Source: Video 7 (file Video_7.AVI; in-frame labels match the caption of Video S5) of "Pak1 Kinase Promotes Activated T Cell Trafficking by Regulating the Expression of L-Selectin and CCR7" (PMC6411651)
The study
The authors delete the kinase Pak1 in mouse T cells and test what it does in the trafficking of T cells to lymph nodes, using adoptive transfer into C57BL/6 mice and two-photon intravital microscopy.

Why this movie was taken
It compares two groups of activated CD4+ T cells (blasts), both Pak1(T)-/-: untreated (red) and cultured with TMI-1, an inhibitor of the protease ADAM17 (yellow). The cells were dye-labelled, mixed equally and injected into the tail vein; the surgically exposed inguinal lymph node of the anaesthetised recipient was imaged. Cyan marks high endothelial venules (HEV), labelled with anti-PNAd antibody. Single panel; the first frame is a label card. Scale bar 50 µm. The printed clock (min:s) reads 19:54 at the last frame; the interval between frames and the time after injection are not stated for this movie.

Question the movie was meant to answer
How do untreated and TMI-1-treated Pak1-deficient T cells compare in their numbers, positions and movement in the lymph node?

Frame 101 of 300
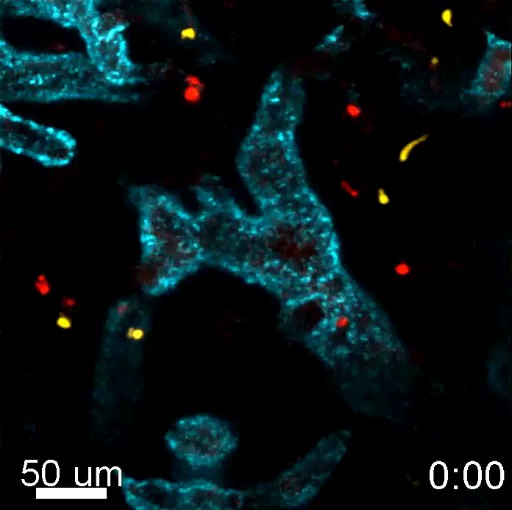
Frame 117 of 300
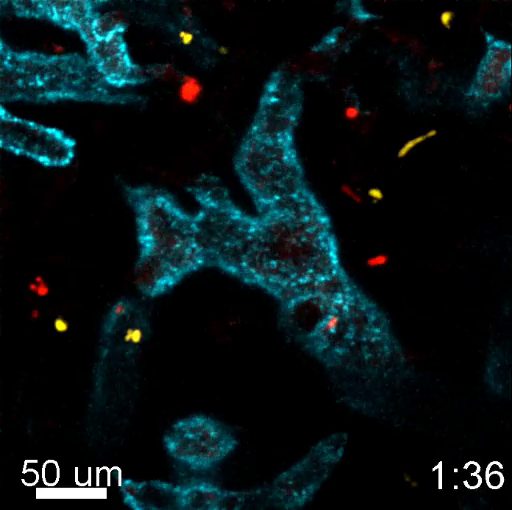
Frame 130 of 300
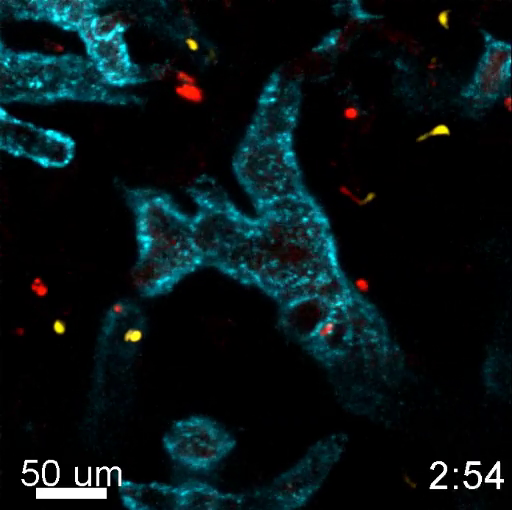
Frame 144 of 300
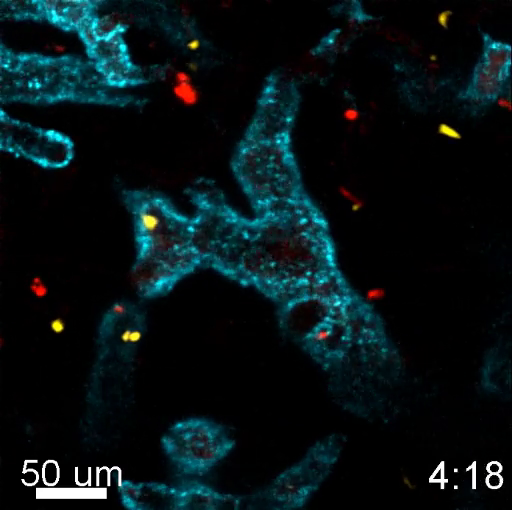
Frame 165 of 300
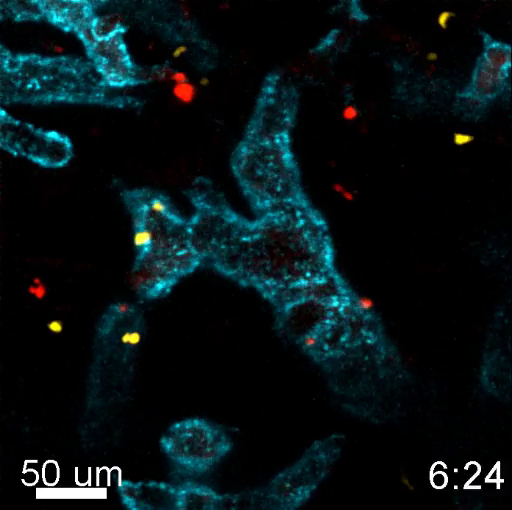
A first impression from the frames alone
Two treated blasts arrest at nearly the same wall spot about 80 s apart. Frames: the first treated cell is bright on the upper wall of the lobe at 3:36 and then creeps down the wall. A second appears in one step between 4:48 and 4:54, within roughly a cell diameter of where the first was at 3:36. No other stretch of this long vessel catches a visible cell in the same minutes. Known: HEV capture depends on flow, PNAd and displayed chemokine, and lymphocyte exit can be clustered at preferred sites. Inference: the lobe may be a capture hotspot, either a low-shear corner or branch mouth or a chemokine-rich patch, or the first cell may have helped slow the second. PNAd is not obviously brighter there than elsewhere, so ligand density alone may not explain it. With two events, chance is a serious alternative.

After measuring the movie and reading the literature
Two T cells stop at nearly one spot
Two transferred T cells stopped, 84 seconds apart, within about one cell width of each other on a lymph-node blood vessel, and two similar pairs appear in one of five other movies opened, but so few events cannot tell a favoured landing site from one cell helping the next, a shared flow path, or chance.

Lymphocytes leave blood in lymph nodes by stopping on high endothelial venules (HEVs) and crawling to an exit. The first reader saw two TMI-1-treated blasts stop at nearly the same place. That is correct, for one pair among four HEV arrivals in the movie. Cell 1 is absent at frame 135 and present at 136 (3:30); cell 2 is absent at 149 and present at 150 (4:54), 84 s later. Cell 2 appears about 5.5 µm from where cell 1 settled and 11 µm from where cell 1 then was. It is not a piece of cell 1, whose area is unchanged (138 then 142 px). Cell 2 leaves through the upper wall about 7 min later; cell 1 stays inside. Duplicate frames and drift do not create the event.

Why they share a spot is untested: flow, chemokine and ICAM-1 were not imaged with it. Several measurements go against a capture hotspot. PNAd is ordinary there (57th-77th percentile). No third cell arrested in the lobe in the next 15 min. Random placement gives a pair this close in roughly 4-8% of trials, for a pair picked after viewing. Clear pairs appear in only 1 of 5 other movies opened.

That movie, Video 1, has two pairs among 11 arrivals, both in untreated cells: Pak1-deficient cells 23 s apart and WT cells 46 s apart. So pairing is not confined to TMI-1-treated cells. Pooled, 3 close pairs among 15 arrivals compare with 0.34 expected (p = 0.0045), but the window was chosen afterwards and only movies with pairs were pooled; other windows give 0.018-0.12, and shuffling times over the real sites gives 0.06-0.51. Clustering is suggested, not shown.

In its arrival frame cell 1 carries a streak beyond the labelled wall. An arriving cell in Video 1 looks the same, so I read it as motion during the stack, perhaps entry from an out-of-plane branch; that is inference.

The passages of the paper that I read do not discuss arrest positions; Fig 1D shows neighbouring WT cells without comment, and Fig 4F gives only percentages. Successive T cells using one HEV crossing site is published in PMC9715433. What remains different is first arrest rather than crossing, on three pairs. I score it as a small new case of a known kind: a true observation with an undecided cause.

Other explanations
1. Chance, about 30%. For: one post hoc pair; random placement gives a pair within 10 px with p = 0.05 and within 15 px with p = 0.08 (3 arrivals, large-vessel rim), or 0.036 and 0.059 (4 arrivals, all HEV rim). Video 1 site clustering is not significant. Against: two further close, near-simultaneous pairs.
2. First cell slows or tethers the second, about 14%. For: cell 2 first appears one cell diameter from cell 1, merged with it in frame 150; Video 1 pairs are also side by side. Against: the two separate at once, and time shuffling does not show dependence (best p = 0.06). Flow direction is unknown.
3. Two cells entered together at 136 and the second lay out of the imaged depth until 150, about 8%. For: the 136 signal is about twice that of 138 (437 and 230 px) and overlaps where cell 2 later is. Against: signal there falls to background by 145 (R about 20), and single arriving cells leave streaks.
4. Fragment of cell 1, about 2%. Against: area unchanged; cell 2 grows to about 140 px and leaves alone.
5. Splice, drift or display artefact, about 1%. Against: duplicates mapped, drift smooth.

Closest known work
PMC9715433 (opened at matching passages) is nearest: in intravital popliteal node, multiple T cells sequentially cross HEV endothelium at the same site, averaging 2.5 T cells per hot spot over 3 h, and it cites earlier 'exit ramps'. Same: successive T cells sharing discrete HEV wall sites. Left as different: first-arrest rather than crossing sites, pairs within 23-84 s, activated blasts. In our pair only cell 2 was seen to cross.
PMC6581778 (opened): HEV TEM imaging; the words searched returned no passage on shared sites.
PMC6209203 (search opening only): an acquired ligand on activated T cells can bridge L-selectin and P-selectin; a lead for cell-assisted capture, not a test.
Seven searches showed no map of HEV first arrests in the titles and openings returned; that is not proof that none exists.

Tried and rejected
Fission of cell 1 (area conserved). Splice or drift. Conspicuously PNAd-rich patch (57th-77th percentile). A TMI-1-only effect (Video 1 pairs are untreated). Reverse migration suggested by the streak outside the wall (similar arrival streak in Video 1).
Limits: the automatic census in Videos 1, 5 and 6 also picked up single-frame passing cells, so persistent ones were chosen by hand; the same detector finds both main-movie arrivals. A check used 10 Video 1 arrivals and a check used 11 (adding the second red cell). The red pair could be a loosely joined doublet. Without it the pooled count falls to 2.

